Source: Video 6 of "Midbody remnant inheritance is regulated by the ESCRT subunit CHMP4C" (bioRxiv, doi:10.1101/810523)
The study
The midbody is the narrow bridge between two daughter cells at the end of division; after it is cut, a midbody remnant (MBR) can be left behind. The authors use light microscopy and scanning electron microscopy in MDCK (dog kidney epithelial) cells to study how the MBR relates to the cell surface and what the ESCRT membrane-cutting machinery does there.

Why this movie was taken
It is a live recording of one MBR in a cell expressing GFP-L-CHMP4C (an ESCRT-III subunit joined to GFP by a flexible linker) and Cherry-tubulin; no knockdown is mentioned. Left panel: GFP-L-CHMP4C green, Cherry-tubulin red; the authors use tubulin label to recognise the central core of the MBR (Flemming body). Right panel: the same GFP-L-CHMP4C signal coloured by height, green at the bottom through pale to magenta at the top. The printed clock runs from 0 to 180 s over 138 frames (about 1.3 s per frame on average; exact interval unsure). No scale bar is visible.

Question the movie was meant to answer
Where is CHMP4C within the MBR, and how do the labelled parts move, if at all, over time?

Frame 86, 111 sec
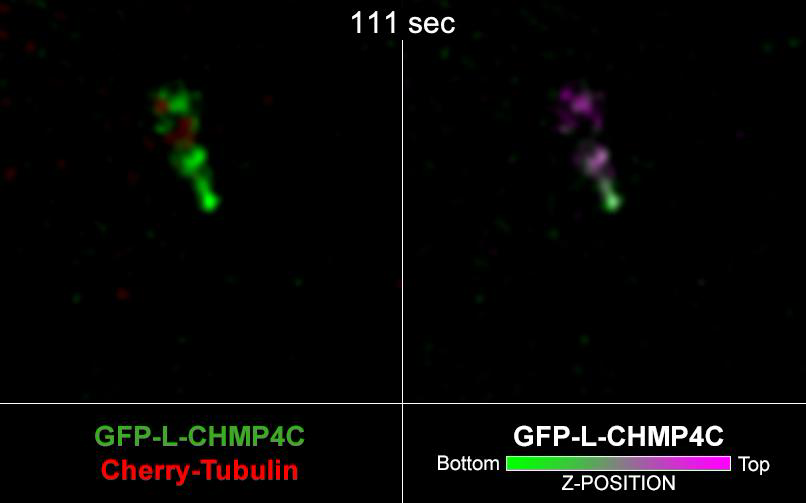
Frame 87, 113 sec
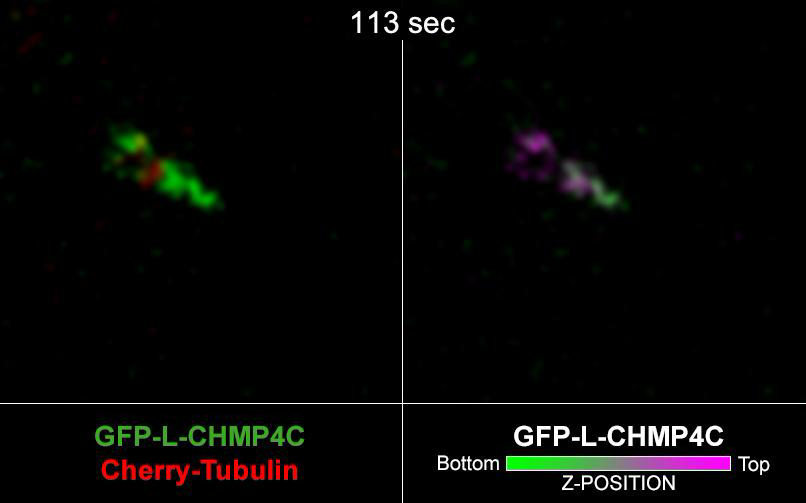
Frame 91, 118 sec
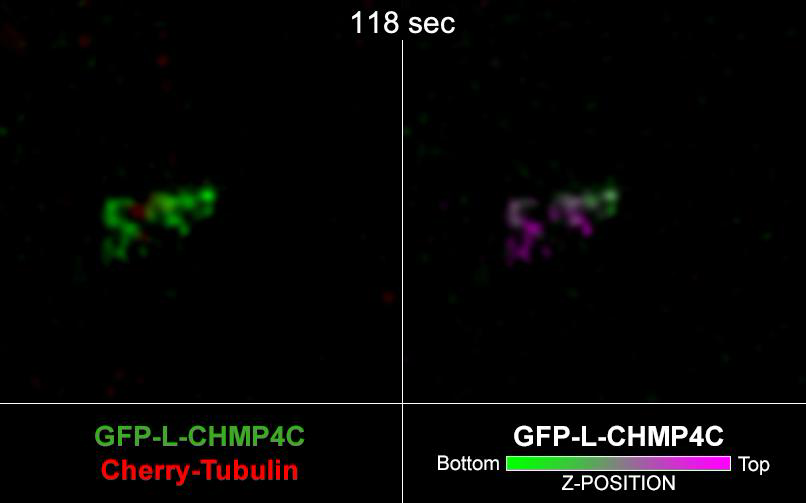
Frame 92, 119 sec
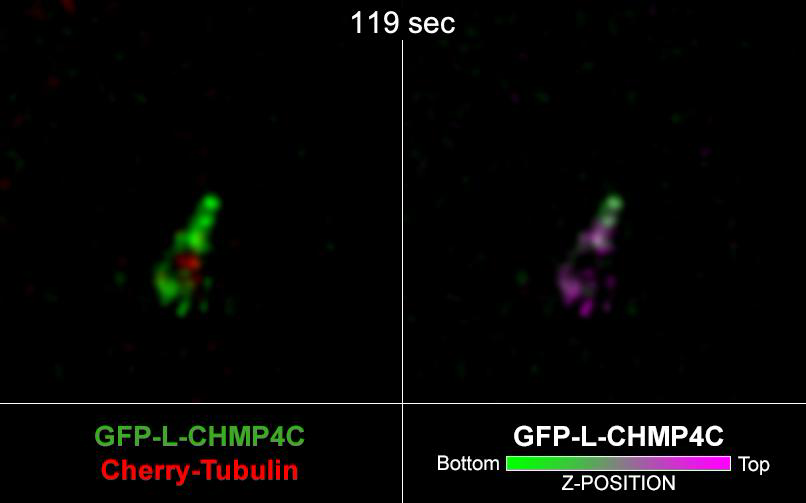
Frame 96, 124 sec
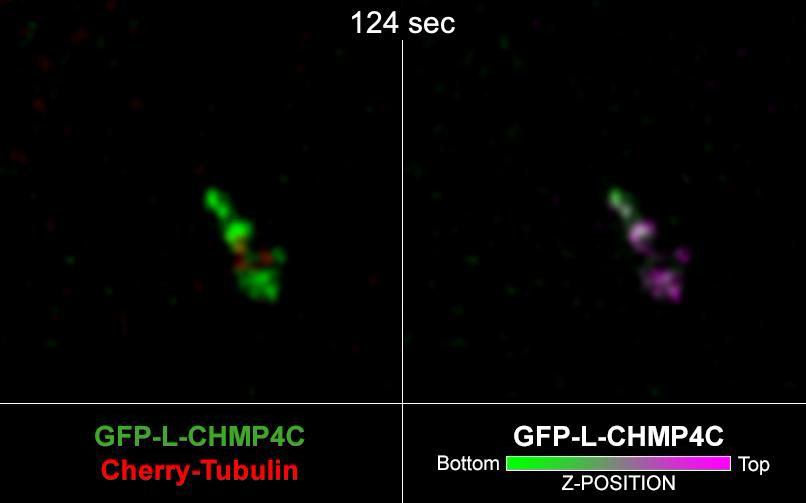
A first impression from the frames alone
The tethered remnant goes almost full circle around a fixed point without detaching. The core and free-side pool are carried about 325 degrees round the tip between 111 and 153 s, then fall back by 157 s, while the tip stays in place and the body keeps its length. This suggests a very compliant attachment that bends or swivels freely, and a free end projecting above the cell surface with nothing blocking its path. Jumps, stalls and reversals favour passive buffeting; local flow or brief pulls remain possible.

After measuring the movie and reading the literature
Tethered midbody remnant swings almost full circle
In one recording, a leftover piece of the cell-division bridge, held to the cell by one end, swung about 324 degrees round its anchor in roughly 40 seconds without coming loose, and the source paper already reports this circling as evidence of the attachment.

What cannot be settled comes first: this is one remnant in one movie, with no flow reporter and no treatment, so what drives its motion is untested, and a bending stalk cannot be told from a swivelling joint.

After a cell divides, a piece of the bridge between the daughters can stay on the surface. Here CHMP4C marks both sides of a tubulin core; one CHMP4C-rich end sits low and the other high. The first reader saw the high end sweep nearly full circle round the low one.

That sweep is real. Upper pool, core and stalk-side pool, tracked separately, wind by 324-325 degrees between frames 86 and 118, then fall back about 70 degrees by frame 121. The largest step is 57 degrees and intermediate positions are visible. Projected length stays at 114-136 pixels, so the body went round the side. Over the sweep the tip varies by 2-3 pixels (SD), the core by 44-54.

Two parts of the reading need narrowing. The tip is only locally fixed: it creeps 22 pixels over the movie. And the remnant does not swivel freely throughout: for 85 frames it keeps to 138 +/- 22 degrees, tighter than all but 0.2-0.4% of reshuffled walks, though tracking noise and the chosen window flatter that figure.

I also tested whether it hops between fixed sectors. It need not: its fastest turn is matched in 26% of shuffles, and the two fastest together in 6.6%. The net turn is matched in 6-7%, which neither demands a push nor rules one out. Passive buffeting of a flexibly attached body, with some angular confinement, is my preferred account at about 60%; flow, a pull at the base and brief surface contact remain possible.

No other movie I opened repeats the circle. Video 2 shows a remnant tilting within a funnel volume, but my attempt to measure it failed; Videos 3 and 7 are too slow.

The source paper already makes the central point, in words and with this experiment: the stalk pool remained immobile while the distal pool 'moved drawing a circle around it'. Figure 5F shows the side switch near two minutes and three arcs round a green centre. Figures 2 and S3 give the funnel, 81 live measurements and a drifting released remnant. Figures 4 and S4 show only static distribution. A later review keeps the stalk model; work on MDCK cilia models passive and active motion together for another organelle.

The finding is true but published in substance. What is left is a small detail, confinement followed by a large turn, seen once.

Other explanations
Local flow or disturbance of the medium: for, two quick same-direction passages and a borderline net turn; against, no tip displacement within frames 86-118; nothing else in the field reports flow; about 20%, untested.
Active pull or membrane motion at the base: for, slow 21.7 px tip creep; against, no tip jump at the passages; about 15%, untested.
Transient contact of the body with surface, microvilli or debris, producing the confinement: for, 85 confined frames and the stall at 283 +/- 10 deg; against, upper pool keeps its high-z colour (index 0.85 in every window), a coarse scale; about 30% as a contributor.
A stiff attachment with a preferred direction would also give the confinement, but must then allow the later turn; not separable.
Tracking, aliasing or splice artefact: under 2% (three markers agree, intermediates imaged, no duplicates).
Bending versus true swivel: cannot be told apart.

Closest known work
Nearest: source preprint 10.1101/810523 (opened): same recording, same conclusion. Left as new: only the angle trace, the 85-frame confinement and the slow tip creep, in one remnant.
PMC7873843 (opened, passages): review; repeats that a membranous stalk joins most MDCK remnants to the membrane; its movement passages concern slow migration to the apical centre, not swinging.
PMC7105448 (opened, passages): MDCK primary cilium tips fluctuate by constrained Brownian motion plus actomyosin-driven base motion; same kind of question, but a different organelle held in an optical trap.
PMC12712889 (abstract only, not opened): tetherin retains vesicles and midbody remnants at the surface; no motion described.

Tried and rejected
First tracker caught the panel divider; discarded. A check cut off the upper pool in many frames; re-linked in a check (one bad frame) and bounded to a disc in a check (some clipping again); net turn 324 deg each time. My earlier wording of two fast 'hops' between sectors was tested in a check and withdrawn as a distinct event. My hand estimate of rotational diffusion of an end-tethered rod was not computed with tools and is no longer used as evidence. Video 2 tracking failed its own check and is not used. A count of background spots included the caption lettering, as it gave one identical value for every frame listed, and is not used. Aliasing, overhead flip and duplicates were tested and rejected as explanations. Micrometre values are inferred, as the movie has no scale bar.

